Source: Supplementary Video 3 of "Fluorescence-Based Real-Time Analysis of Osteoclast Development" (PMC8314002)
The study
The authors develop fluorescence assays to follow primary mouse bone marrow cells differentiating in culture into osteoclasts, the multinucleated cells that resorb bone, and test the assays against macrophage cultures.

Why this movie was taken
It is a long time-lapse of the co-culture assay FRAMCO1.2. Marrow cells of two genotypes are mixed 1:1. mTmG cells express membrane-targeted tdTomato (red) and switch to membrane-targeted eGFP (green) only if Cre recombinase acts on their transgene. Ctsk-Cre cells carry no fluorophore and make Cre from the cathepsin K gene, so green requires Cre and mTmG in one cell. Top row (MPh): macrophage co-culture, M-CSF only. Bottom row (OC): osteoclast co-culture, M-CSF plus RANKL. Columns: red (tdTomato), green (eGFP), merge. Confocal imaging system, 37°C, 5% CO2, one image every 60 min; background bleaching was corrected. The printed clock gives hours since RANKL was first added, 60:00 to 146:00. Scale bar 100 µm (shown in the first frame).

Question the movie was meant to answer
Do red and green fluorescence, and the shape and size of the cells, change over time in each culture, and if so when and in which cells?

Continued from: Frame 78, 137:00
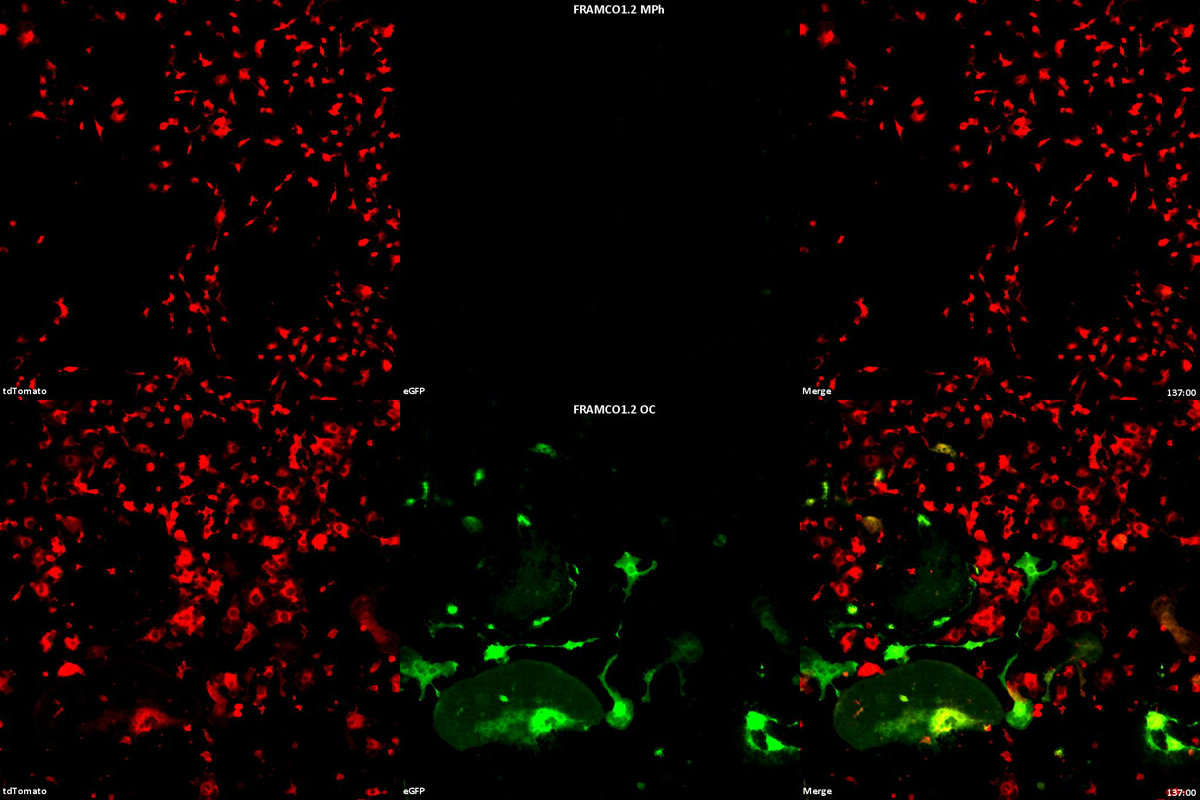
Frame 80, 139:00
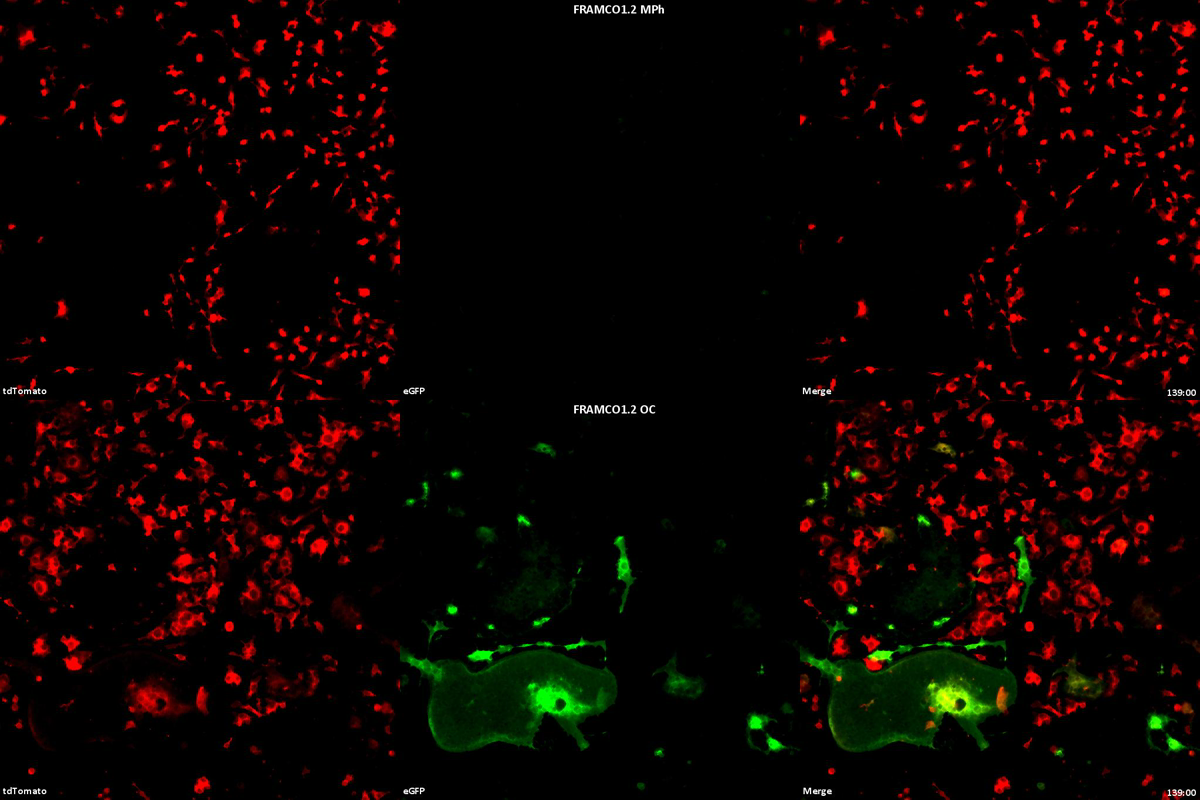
The giant osteoclast near the lower edge has probably fused with one of the fragments, so pieces that parted may be taken back into a larger cell. The eGFP-positive body touching its tip at 137 h loses its boundary by 138 h, when a lobe continuous with the giant occupies its place; by 139 h the lobe has broadened and its junction has smoothed. The tdTomato patch once overlapping that fragment now lies within the lobe but stays discrete, suggesting an overlying cell or unmixed membrane.

On the opposite side, an eGFP-positive neighbour spreads, showing ring profiles, and by 139 h its arm appears continuous with the giant, possibly beginning another fusion. The giant's lower margin becomes notched, with a protrusion beside it, while a sharp, round dark area within its dual-reporter zone could be a vacuole or opening.

The star-shaped fragment becomes a spindle, and others form a beaded strand along the giant. The branching dual-reporter neighbour contracts and the far-border cell fades. The M-CSF macrophages remain small and essentially eGFP-negative.

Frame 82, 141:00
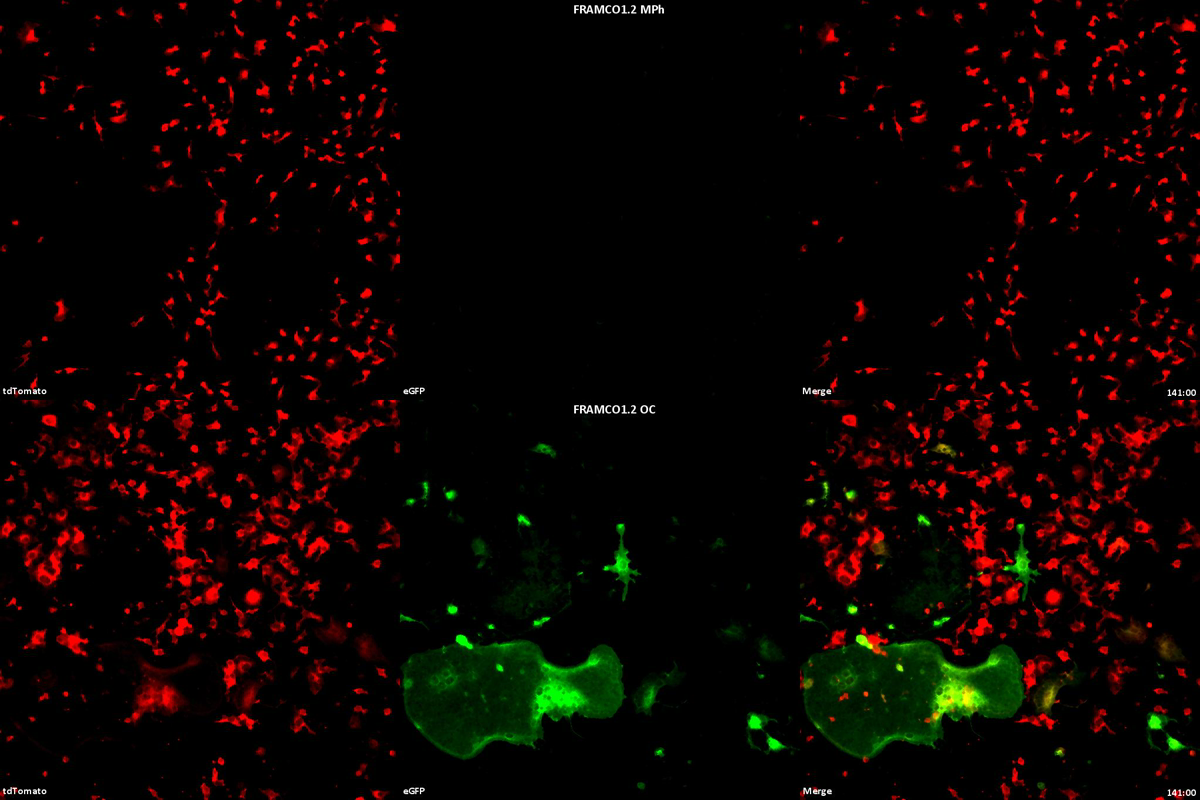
The giant osteoclast near the lower edge has very probably completed its second fusion. The neighbour's arm, joined to it at 139 h, is replaced by 140 h with a broad lobe carrying a separate cluster of nucleus-like rings. By 141 h that cluster lies further inside one smooth eGFP-positive sheet, away from the main cluster, so membranes appear to merge before nuclei gather. Since both partners already made eGFP, new recombination is not needed to explain the signal.

On the other side, the giant's lobe reaches the beaded strand at 140 h; by 141 h the strand is gone, leaving a taut, concave rim and a compact body at the margin. The giant may have absorbed part of it, or the strand may have snapped and retracted. The discrete tdTomato patch shifts inward and is lost in the dual-reporter zone, now favouring membrane mixing. The round dark area closes, so it was a transient vacuole or opening.

The spindle-shaped fragment grows spiky arms. The M-CSF macrophages remain small and essentially eGFP-negative.

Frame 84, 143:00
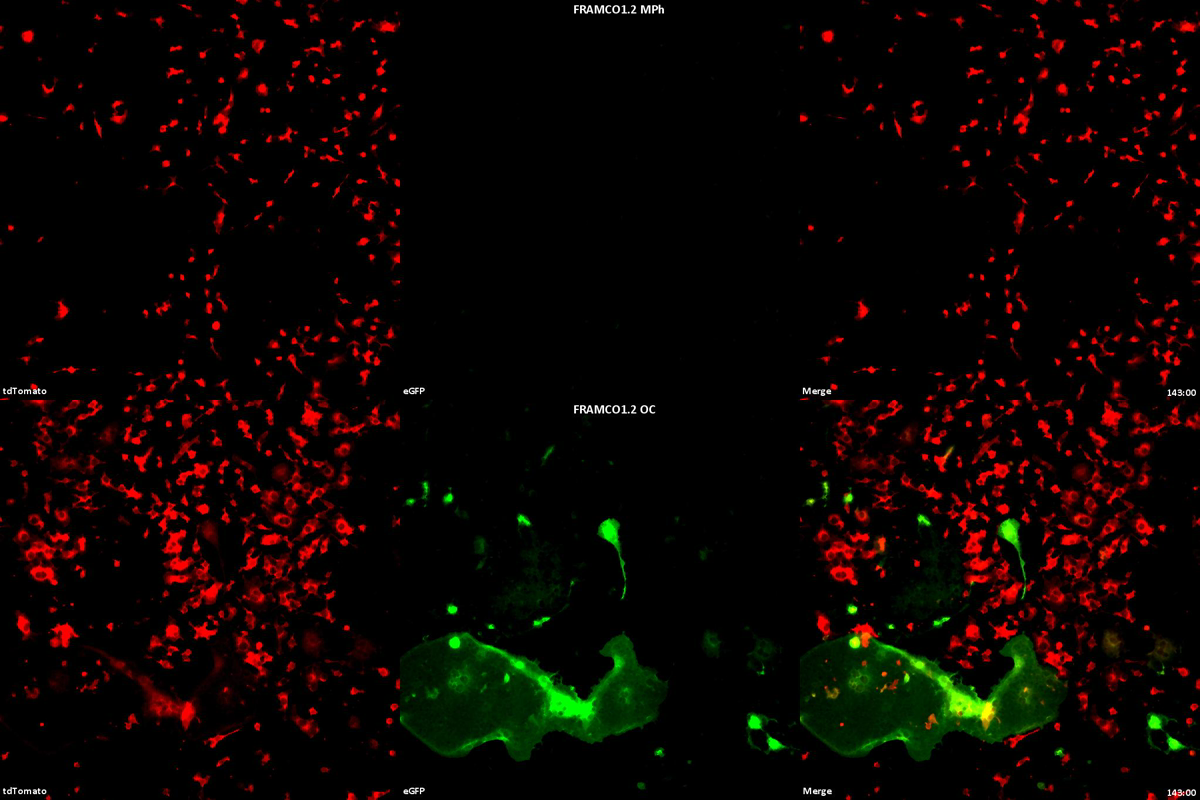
The giant osteoclast near the lower edge has probably taken in a third partner, a cell still carrying much tdTomato. This dual-reporter neighbour, separate at 141 h, reaches the giant's narrowed lobe at 142 h. By 143 h its separate outline is gone, and the lobe has widened into its place with a small tdTomato-containing patch inside. That patch could be the newcomer's unmixed membrane or nuclear region, although overlap remains possible.

The giant meanwhile constricts between its two sheets. Its dual-reporter zone stretches along a straight, spiky rim, probably where membrane gathers under tension and retraction fibres hold the edge. Its second ring cluster stays well apart from this zone, so nuclear gathering has stalled, despite the movement I noted at 141 h.

The spiky eGFP-positive fragment smooths into a rod by 142 h, then a broad-fronted teardrop with a long tail. It can therefore still polarise, which argues that it is viable. The M-CSF macrophages remain small and essentially eGFP-negative, and they are thinning out, from roughly 160 to 140 countable tdTomato-positive cells in two hours, through death, detachment or departure.

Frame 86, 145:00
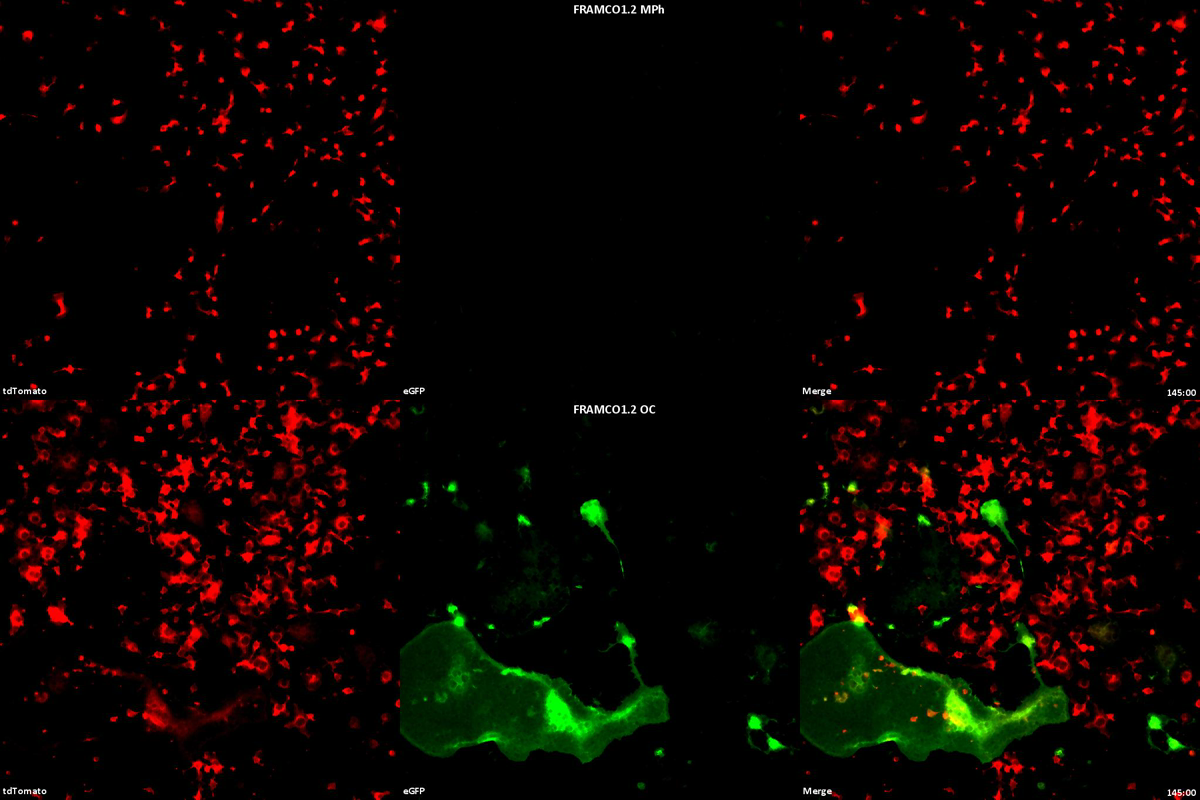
The giant osteoclast near the lower edge is under tension again and is drawing out the lobe it recently enlarged. The knob of that lobe thins by 144 h to a small eGFP-positive body on a stalk. By 145 h the stalk is longer but unbroken, and the lobe has shrunk to a blunt arm, so this may be early fission or only slow rear retraction. The newcomer's discrete tdTomato patch is gone from 144 h, and a tdTomato streak now runs along the arm into the central dual-reporter zone. This supports fusion with membrane mixing, though tension could also gather membrane there. The separate ring cluster stays put in the broad sheet, so nuclear gathering remains stalled.

The teardrop-shaped fragment spreads a rounded front at 144 h and moves on, its tail stretched to a fine, unbroken thread that ends in a bulb by 145 h. This supports viability and active migration, as in the motile daughters of osteoclast fission [PMC7938889]. Two compact eGFP-positive bodies gather against a tdTomato cell at the giant's margin; engulfment is possible but unproven. The M-CSF macrophages remain small and essentially eGFP-negative.

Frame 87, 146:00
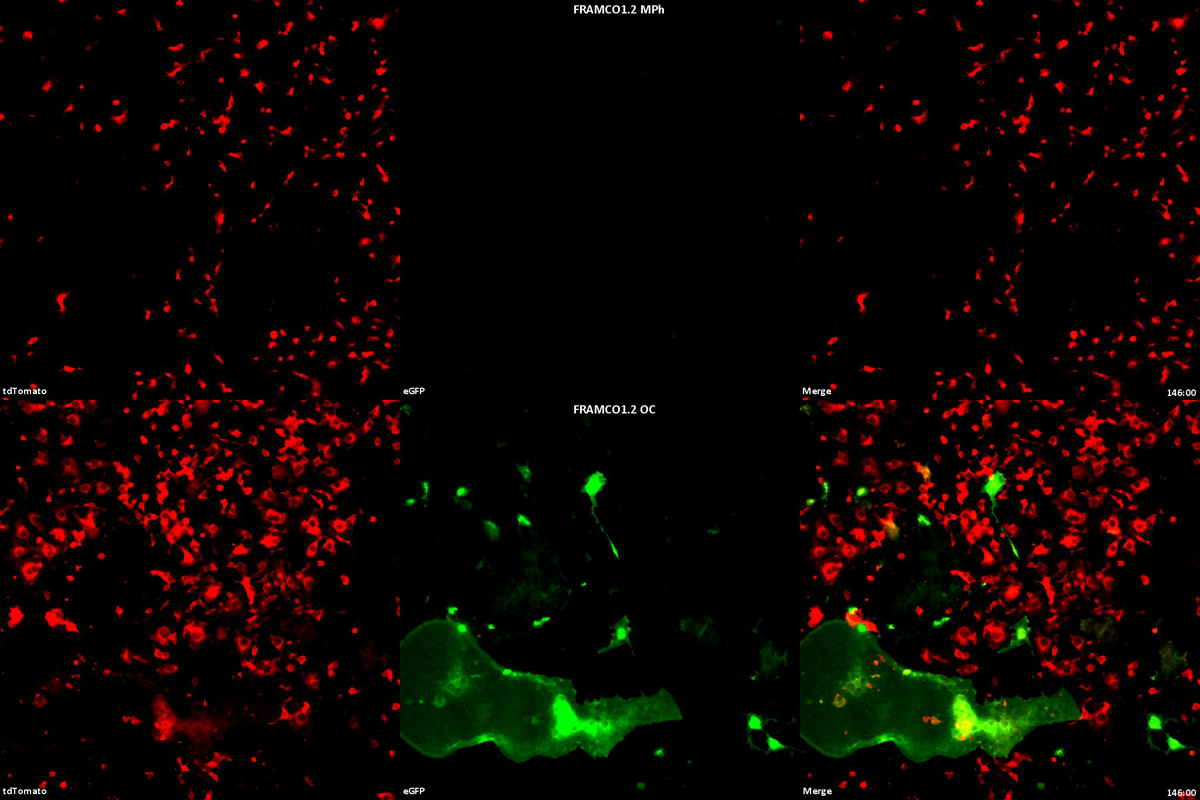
The giant osteoclast near the lower edge has shed its stalked knob: by 146 h no continuous stalk is visible and the knob is a separate eGFP-positive body with its own spiky processes. Early fission now fits better than slow rear retraction alone, though a very fine thread could be missed. With that pull released, the giant's arm spreads, filling its concave side and lengthening slightly behind a fringed edge. The giant now spans about 500 µm within the field. The tdTomato streak shortens back toward the central dual-reporter zone, so part of it probably was membrane gathered under tension. The separate ring cluster still has not joined that zone.

The migrating fragment keeps its trailing thread and bulb. The two compact bodies remain distinct beside the tdTomato cell, without visible engulfment.

The M-CSF macrophages end small, sparse and essentially eGFP-negative, while small tdTomato cells remain dense around the osteoclasts: across the movie, strong eGFP and giant size appeared only with RANKL.

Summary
M-CSF sustains marrow macrophages, and added RANKL drives some to fuse into osteoclasts. In a mixed fusion, Cre made from the cathepsin K gene can reach mTmG nuclei, remove the tdTomato cassette and permit eGFP synthesis; old tdTomato protein lingers. At 60 h the RANKL culture already held broad, spread cells, one faintly eGFP-positive. eGFP appeared in about half a dozen cells by 71 h, rose about threefold from 77 to 82 h, and kept climbing to 123 h. Some cells enlarged hours before switching. Nucleus-like rings were visible in an eGFP-positive cell by 71 h and filled many giants from 86 h. Giants were lost at 85, 92 and 95 h, the last three together. The central osteoclast spread into an eGFP-rich sheet by 113 h, then probably ruptured between 125 and 126 h. Others repeatedly stretched, split and rejoined. Near the lower edge, two bodies that had drawn apart at 118 h reunited at 132 h; the resulting giant probably gained partners at 138, 140 and 143 h, spanned about 500 µm of the field by 146 h, and then shed a small body.

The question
The movie answers clearly that the reporters and cell form diverge between cultures, but only partly which cells fused, and when. With RANKL, eGFP was faint in one cell at 60 h, clear in several by 82 h, about five times higher overall at 123 h, and concentrated in giants at 113–146 h, where tdTomato became weak or patchy. Small tdTomato-positive cells persisted and roughly doubled in coverage from 114 to 144 h, and some large cells switched late or never strongly. With M-CSF alone, eGFP was essentially absent throughout; countable tdTomato-positive cells rose from about 60 to 190 by 114 h, then fell to about 130 by 146 h, staying small apart from a few larger cells. Because M-CSF cells lack both RANKL-driven fusion and cathepsin K induction, they do not separate these two requirements. Unlabelled partners and nuclei, hourly images and one field per culture limit the answer, and bleaching correction limits intensity comparisons.

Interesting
First, osteoclast parts separated and found partners again. A small single-ringed cell left a many-ringed osteoclast by 93 h and merged with an arm fragment of a giant at 121–122 h. Two bodies drew apart at 118 h, kept a strand, and reunited at 132 h. One fragment joined the giant at 138 h, and another migrated at 143–146 h. This resembles recycling through motile daughter cells [PMC7938889] and the separation and re-fusion seen in culture [PMC3349023]. I am fairly confident of separation and rejoining, less so of complete fission, since strands often persisted. Minute-scale imaging with nuclear and cytosolic labels, plus photobleaching across bridges, would test it.

Second, giants were lost abruptly: by compact collapse at 85 and 95 h, fragmentation at 92 h, or rupture that left a fading eGFP footprint from 126 to 146 h. The 85 h collapse also left a footprint, so these may be grades of one process, and three losses in one hour hint at a shared trigger. Death is not proven. Confidence is moderate; live caspase and membrane-permeability dyes would distinguish them.

Third, after the merger at 140–141 h, a nucleus-like ring cluster stayed apart from the giant's dual-reporter zone through 146 h, whereas rings gathered centrally within an hour of the reunion at 132 h. Membrane joining may outpace nuclear gathering. Confidence is low to moderate, as nuclei are unlabelled. Nuclear tracking with microtubule or actomyosin inhibitors would test this.

